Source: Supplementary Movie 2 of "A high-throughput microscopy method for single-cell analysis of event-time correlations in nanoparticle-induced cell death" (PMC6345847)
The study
The authors place human cancer cells (A549 lung, Huh7 liver) on arrays of 30 × 30 µm fibronectin squares surrounded by a cell-repellent coating, ideally one cell per square. They add 58 nm amino-modified polystyrene nanoparticles and follow pairs of fluorescent markers in each cell to time individual events.

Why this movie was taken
It is an example of the single-cell observations. Four adhesion sites are shown after 25 µg/mL nanoparticles, the lower of the two main doses; the movie legend does not name the line, probably A549. Left panel: phase contrast. Middle (purple): CellROX, which fluoresces more strongly when oxidised by reactive oxygen species. Right (cyan): LysoTracker, which accumulates and fluoresces in acidic compartments such as lysosomes and late endosomes. Dyes and nanoparticles were applied together and not washed out. One frame every 10 min; the printed clock runs from 00:00 to 29:50 h. Scale bar 30 µm.

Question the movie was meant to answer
How do the shape of each cell and its two marker signals behave over about 30 h, when does any change occur, and does timing differ between cells?

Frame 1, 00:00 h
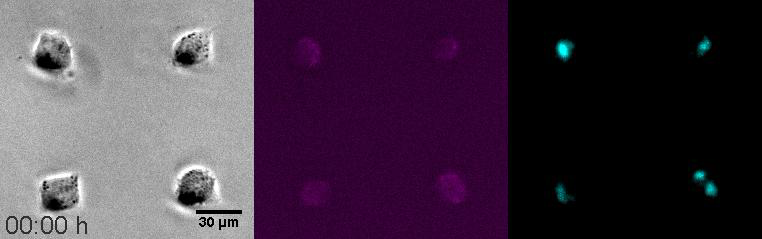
Each cell here is a human cancer cell, probably A549, holding onto its own fibronectin square through integrins, so neighbours cannot touch and each responds alone. Its lysosomes are the compartment under test. Proton pumps keep them acidic, and that acidity traps LysoTracker, so the signal reports both the acidic volume and an intact membrane holding the proton gradient. From other work, amino-modified polystyrene particles are endocytosed, reach lysosomes, swell them and permeabilise their membranes; leaked proteases may then damage mitochondria, raising reactive oxygen species and leading to death (PMC5936715). CellROX lets the experiment ask whether oxidative stress follows lysosomal failure, and whether each cell keeps its own schedule.

At the start all four sites are occupied by attached, compact cells with intact outlines. The lower-left cell fills out a nearly square shape, as expected when adhesion follows the fibronectin, while the others are rounder and probably less spread. Acidic compartments are already loaded and clustered in part of each cell, most strongly at upper left; the lower-right site has two separate clusters, either two lysosome groups or possibly two cells. CellROX stands only moderately above the surrounding medium in every cell; the dye has just been added and is not washed out, so this may mean low oxidation or simply that it has barely loaded. The cells thus already differ in acidic content before any visible damage.

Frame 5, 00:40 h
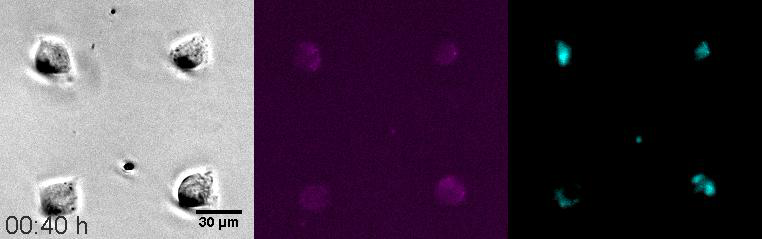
All four cells keep their acidic compartments intact over these 40 minutes and mainly rearrange them. LysoTracker stays concentrated in bounded clusters, so the proton gradient is holding. In the lower-right cell the two separate clusters come together by about 00:20 and then form a lobed mass. That favours two lysosome groups within one cell over two cells, though it does not settle it. The clusters also change outline in the other cells, probably because motors carry lysosomes along microtubules. The upper-right cell's edge shifts from frame to frame, consistent with a working cytoskeleton.

CellROX edges up in every cell while the medium around them darkens, most simply because the cells take up the fresh dye and oxidise it at their ordinary rate; there is no sudden burst. Faint spots fluctuate in the upper-left cell. Particles have probably begun to bind and be endocytosed, but 58 nm beads cannot be resolved here. The LysoTracker-positive body drifting between the sites is unattached, probably a cell fragment or debris, and is not material seen leaving these cells.

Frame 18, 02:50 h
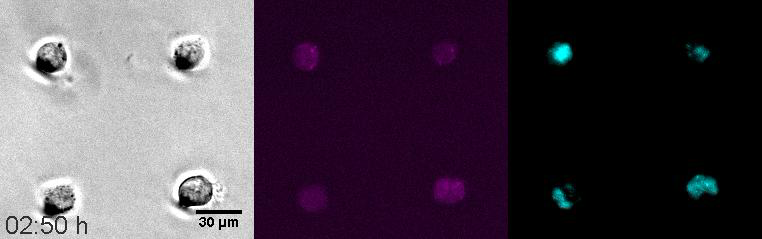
The cells are drawing in toward rounder shapes while their acidic compartments load up. The upper-left cell loses its corners and is nearly round by 02:50 h, and the lower-left cell gives up part of its square outline. Actomyosin tension is probably exceeding adhesion at the edges, as an early particle response or ordinary shape cycling. The lower-right cell also becomes smoother and rounder, with ragged membrane, perhaps ruffles or blebs, beside it from about 02:10 h.

LysoTracker grows by about half in the upper-left cell and at the lower-right site and more than doubles in the lower-left cell. More dye may be loading, or the acidic volume may be expanding, as lysosomes do in other cells given these particles (PMC5936715). In the upper-right cell the signal turns dim and scattered, yet its total rises slightly, so its lysosomes are spreading out and not losing acid.

CellROX climbs by roughly 35–45% in each cell over this interval, gradually, which fits continued dye uptake with steady oxidation; no burst stands out. At lower right it shows two lobes split by a cleft and the LysoTracker clusters separate again before rejoining, so my earlier preference for one cell is weaker: a binucleate cell or two tightly packed cells remain possible.

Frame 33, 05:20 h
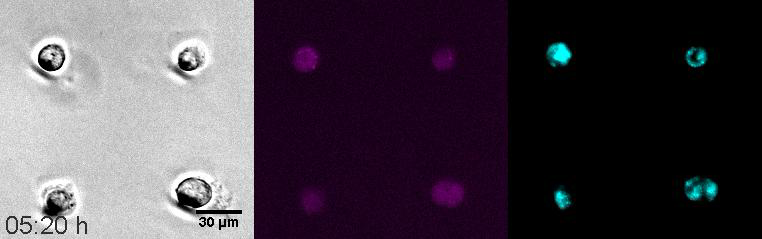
The upper-right cell now contracts abruptly while its lysosomes stay acidic. It stays ragged until about 04:00 h, then by 04:30 h is small, round and smooth-edged, and LysoTracker regathers into a ring around an unlabelled centre while its total increases by about half within an hour. The ring is probably lysosomes packed around the nucleus or a large non-acidic vacuole. Rounding may bring more of the cell into focus, so the jump need not mean more acid.

The lower-left cell shrinks more gradually, and its acidic compartments condense into one compact cluster. This cluster is the first to pass its maximum, at about 04:00 h, and by 05:20 h it has slipped by some 15%, an early sign that its lysosomes are starting to fail. The upper-left cell stays round and its loading still increases. At lower right, LysoTracker separates again into two groups, leaving cell number unresolved. The frayed fringe beside that site widens but lacks detectable signal from either dye, so it probably consists of thin membrane protrusions or blebs, or shed material.

CellROX keeps climbing gradually in the upper-left and upper-right cells and less at lower right, but levels off at lower left, where acidity begins to slip. Rounding therefore comes with steady dye oxidation or uptake, without an abrupt burst, and its timing differs between cells.

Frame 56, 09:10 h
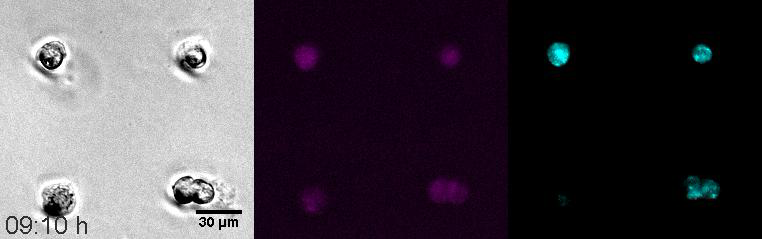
The lower-left cell is the first to lose its acidic compartments, while its neighbours largely keep theirs. Its LysoTracker cluster, already slipping, falls to half its maximum by about 06:30 h and to a tenth by about 08:30 h, and is barely detectable by 09:10 h. The upper-left cell keeps about four-fifths of its maximum over the same period, so general bleaching cannot explain this loss. A decline over some three and a half hours suggests that lysosomes leak one after another or lose their proton gradients gradually; in the same study's movie at 100 µg/mL, by contrast, most cells' LysoTracker collapses within about 20 minutes. LysoTracker cannot separate rupture from pump failure. The cell stays on its site but becomes coarsely granular, probably a sign of advancing injury. Its CellROX stays flat throughout, so here acidity is lost before any rise in oxidation beyond the early loading.

At lower right, a cleft deepens from about 06:40 h until two rounded lobes are distinct in outline and in both dyes. Together with the two clusters present from the start, this now favours two adjoining cells over my original one-cell reading, though slow cleavage of one cell remains possible. Their LysoTracker loses about a quarter and turns patchier. In the upper-right cell the acidic ring closes into a compact mass, so its lysosomes still hold acid.

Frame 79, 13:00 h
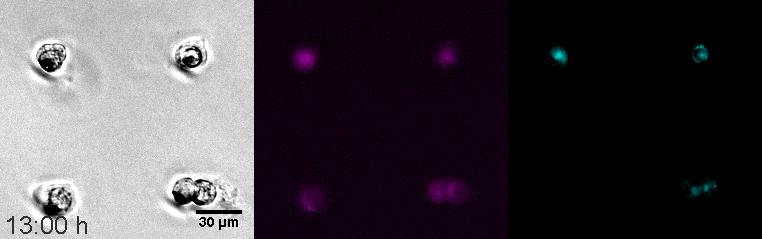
The remaining acidic compartments are now failing at all three other sites, hours after the lower-left cell, whose last LysoTracker spot disappears by about 11:00 h. Each of the three loses some 60–70% between 09:10 and 13:00 h, on nearly the same course. In the upper-left cell, signal that filled the body at 09:10 h fades first at the periphery and leaves one compact cluster by 13:00 h. This patchy, hours-long loss suggests that lysosomes leak or lose proton pumping in turn, with any survivors gathered centrally; the near-synchrony makes bleaching or dye depletion a likely contributor, though neither would readily clear the periphery first. The lower-right lobes retain only sparse acidic patches. In the upper-right cell, a weaker LysoTracker ring surrounds a sharp round body, probably a vacuole or condensed nucleus.

CellROX now rises again. The upper-left cell becomes clearly brighter as its signal draws into a smaller body, with a modest increase in total. The lower-left cell, flat for hours, gains about a third to a half between 12:00 and 13:00 h, after its acidity has gone, and at 12:30 h pushes out a small bud that widens into a pale bulge by 13:00 h. Its oxidation, or the entry of dye through a failing membrane, thus picks up together with blebbing, probably from weakened membrane–cortex attachment. The upper-left cell also bears bulges along its edge, but none has clearly burst.

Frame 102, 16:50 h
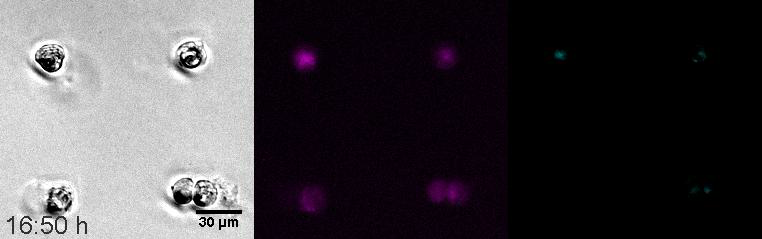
The lower-left cell, first to lose acidity, is now ballooning. Its pale bulge rounds up by 13:40 h, enlarges until about 15:00 h to roughly the width of the cell body, then persists with fading contrast while the body stays dense and granular. Membrane has probably detached from the actin cortex and filled with water as ion control fails. The fading contrast suggests dilute contents or a leaky membrane, but no dye here tests membrane integrity. Ballooning begins hours after its lysosomes start to lose acidity, consistent with lysosomal damage preceding lytic death, though order alone does not prove cause.

As the balloon grows, this cell's CellROX finishes a sharp rise: by about 14:00 h its total is some 75% above the noon level, mostly in the body with a faint share in the balloon, and it then levels off. Oxidation may have surged after lysosomal failure, or a permeable membrane may have let more dye in.

The other cells produce no comparable balloon, yet their acidity keeps draining. The upper-left cluster shrinks and dims, the upper-right ring breaks into remnants, and each lower-right lobe keeps about one faint spot. CellROX becomes stronger and more compact at upper left, reaching its plateau by about 16:00 h, but gains only about a tenth at the other two sites. Oxidation therefore differs between cells in both size and timing.

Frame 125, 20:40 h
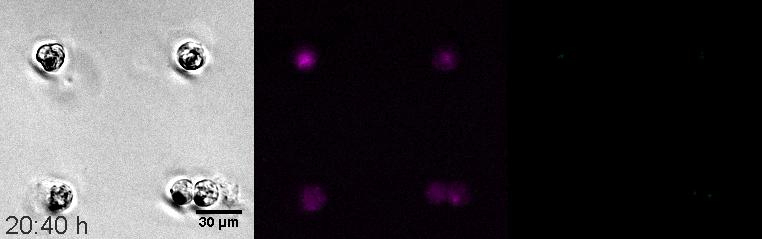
The last acidic compartments are now nearly lost at every site, so the four sites converge on the state the lower-left cell reached by about 11:00 h. The upper-left cell's final LysoTracker cluster fades gradually, and only traces remain there, in the upper-right cell and in the lower-right lobes by 20:40 h. The few surviving lysosomes have probably leaked or lost proton pumping; because these remnants dim together at similar rates, bleaching or dye depletion may contribute more than before.

Outlines change little during this loss. The lower-right lobes keep their outlines and cleft, with only slight internal rearrangement, which suggests little remaining cytoskeletal activity, while the upper-right cell's interior shifts within a steady outline. The lower-left balloon becomes fainter without a visible burst, consistent with dilution or leakage. The upper-left cell's outline turns more lobed at 20:40 h, possibly renewed blebbing.

CellROX holds its plateau, strongest and compact at upper left, and slips slightly elsewhere. In one lower-right lobe its signal concentrates into a small focus, apparent by about 18:20 h and sharper by 20:40 h, while the site's total falls, so dye is gathering locally and overall oxidation is not rising there. Losing the remaining acidity therefore triggers no shared oxidative burst.

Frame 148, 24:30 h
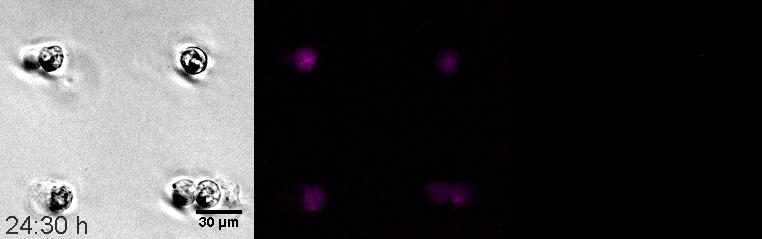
The upper-left cell now pushes out a large bleb, supporting my reading of its lobed outline at 20:40 h as renewed blebbing. A dark bud juts from its flank by 21:00 h, enlarges into a rounded body by about 22:40 h, then stays to 24:30 h. Healthy blebs usually retract within minutes as actomyosin rebuilds beneath them, so one lasting hours suggests the cortex is no longer being repaired. It is sharper and more compact than the lower-left cell's pale balloon, so it may be an early swelling or an apoptotic-like fragment; without a membrane-integrity or caspase marker, the death mode stays open.

The upper-right cell changes in the same hours: between about 21:00 and 22:20 h its uneven translucent rim gives way to a smooth, sharply bounded sphere about 21–22 µm across, probably because water entry or loss of cortical structure lets the membrane round up. Both changes come after acidity has nearly gone, hours later than the lower-left balloon. Only barely detectable LysoTracker traces linger, mainly in the upper-right cell.

In the upper-left cell CellROX loses brightness but hardly any total, since the signal spreads over a wider area, so the dye is redistributing within the cell. It falls by about a quarter in the upper-right cell and less at lower right, through bleaching, dye leakage or less oxidation. The lower-right focus persists, so it is real but local, not a burst.

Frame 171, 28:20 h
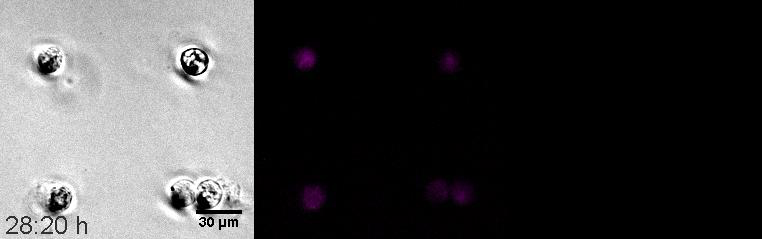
The upper-left cell's large bleb ruptures, and the cell loses contents with it. The bleb stays attached and dense for about five hours, pales from about 25:50 h, swells abruptly at 26:30 h into a wide, pale dome against the body, and is gone by 26:40 h, leaving a compact, coarsely granular body and, briefly, a very faint rim. Within the same half hour the cell's CellROX drops by about a quarter, while the other sites hold steady. The bleb itself carried only a few per cent of the signal, so most of the lost dye came out of the cell body. Final swelling, disappearance and dye loss together fit an opened plasma membrane and a lytic end better than an apoptotic-like fragment, collapse or simple detachment, although no dye here tests membrane integrity directly. The CellROX that remains is probably bound to cell structures.

The lower-left balloon persists with no such step in its CellROX, so comparable swellings end on different schedules. The upper-right cell keeps its smooth spherical outline and the lower-right lobes barely change shape, which suggests little remaining cytoskeletal activity.

The upper-right cell's last LysoTracker trace disappears by about 26:20 h, and no site recovers, so acidity is not being rebuilt. CellROX otherwise dims slowly, and the lower-right focus becomes less distinct.

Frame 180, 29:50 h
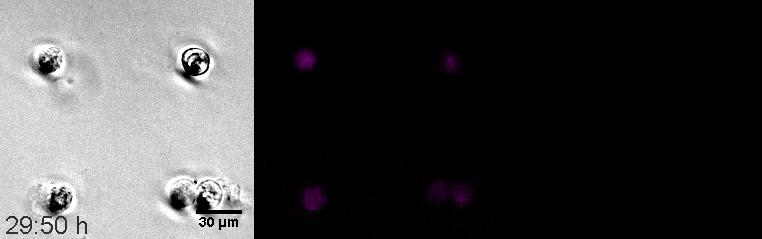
The injured cells are now almost static. LysoTracker stays undetectable at every site, so the lysosomes have not restored their acidity. The upper-right cell alone visibly reorganises: its blotchy interior resolves, mostly after about 29:00 h, into a curved band around a rounder inner body while its outer edge holds. A vacuole may be swelling or cytoplasm separating from the nucleus, though a slight focus change could contribute.

Beside the upper-left cell no bleb re-forms, so this cell is not rebuilding the membrane it lost. The lower-left balloon remains as a pale outline, and CellROX stays weak and nearly level, without a burst.

Across the movie, the cells round and load LysoTracker, then lose acidity before swelling, with hours between cells. CellROX climbs gradually early on and again in mid-movie, sharply only in the lower-left cell once its acidity has gone, and steps down at upper left when the bleb is lost. That order fits early lysosomal failure but does not prove cause, and death is not directly measured here.

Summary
Each cancer cell, probably A549, keeps its lysosomes acidic by proton pumping, and that acidity traps LysoTracker. In other work, amino-modified polystyrene particles reach lysosomes, swell and permeabilise them, and leaked proteases then damage mitochondria (PMC5936715). Here the cells first draw in their edges: the upper-left cell is nearly round by 02:50 h and the upper-right by 04:30 h. Meanwhile LysoTracker doubles or triples everywhere, peaking at about 04:00 h at lower left and 05:30–07:30 h elsewhere, through dye loading, lysosome expansion or both. Acidity then drains over hours. The lower-left cell falls to half its peak by 06:30 h and finishes by about 11:00–12:00 h; the others reach half at 10:50–12:20 h and keep only traces by 20:40 h. CellROX roughly doubles to triples by about 05:20 h as dye loads, then rises again: gradually at upper left to a plateau near 16:00 h, and by some 75% within two hours at lower left, from 12:00 h. The lower-left cell buds at 12:30 h and balloons until about 15:00 h. The upper-left cell bears a large bleb from 21:00 h; it swells and vanishes at 26:30–26:40 h as a quarter of the cell's CellROX is lost. By 29:50 h the cells are nearly static. Lysosomal failure before swelling fits the proposed route, but particles, lysosomal rupture and death are not directly shown.

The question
Largely answered for these few cells. Rounding, LysoTracker rise and loss, and later swelling are clear, and their timing differs between cells: the lower-left cell loses half its acidity four to six hours before the others, which then decline almost together. At lower left the order is acidity loss, CellROX rise, ballooning. At upper left CellROX brightens while acidity is draining and the bleb comes hours after. The upper-right and lower-right sites show smaller CellROX changes and no balloon. LysoTracker declines smoothly here, whereas in the study's 100 µg/mL movie most cells lose it within about 20 minutes, so no single breakdown time can be assigned. Bleaching or dye depletion probably adds to the shared late decline, and faint signal may lie below the display floor. The early CellROX rise cannot be separated from dye loading. Without untreated cells or a death marker, the particles' causal role remains untested.

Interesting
The upper-left cell loses about a quarter of its CellROX in the half hour when its bleb swells and disappears, although the bleb held only a few per cent. The membrane probably opened and soluble contents escaped from the body. The timing is well supported, the membrane failure inferred. The lower-left balloon shows no such step and persists to 29:50 h, so membranes may fail in different ways or the lower-left one may have leaked earlier. Propidium iodide, a caspase reporter and osmotic protection would separate these.

Acidity in the upper-left cell fades from the periphery inward, leaving one central cluster by 13:00 h. Lysosomes may differ in particle load or resistance, or survivors may gather near the nucleus. The pattern is fairly clear, its cause uncertain. Labelled particles, galectin-3 (a rupture reporter) and single-lysosome tracking would test this.

The lower-right site carries two LysoTracker clusters at 00:00 h and two clear lobes by 09:10 h, which lose acidity on similar schedules. Two adjoining cells are likely, though a binucleate cell or stalled division is possible. The upper-left and upper-right cells, which touch nothing, decline on nearly the same course, so the shared schedule needs no contact; common exposure or bleaching could explain it. Nuclear and membrane labels, and comparing paired with single cells across many sites, would tell.

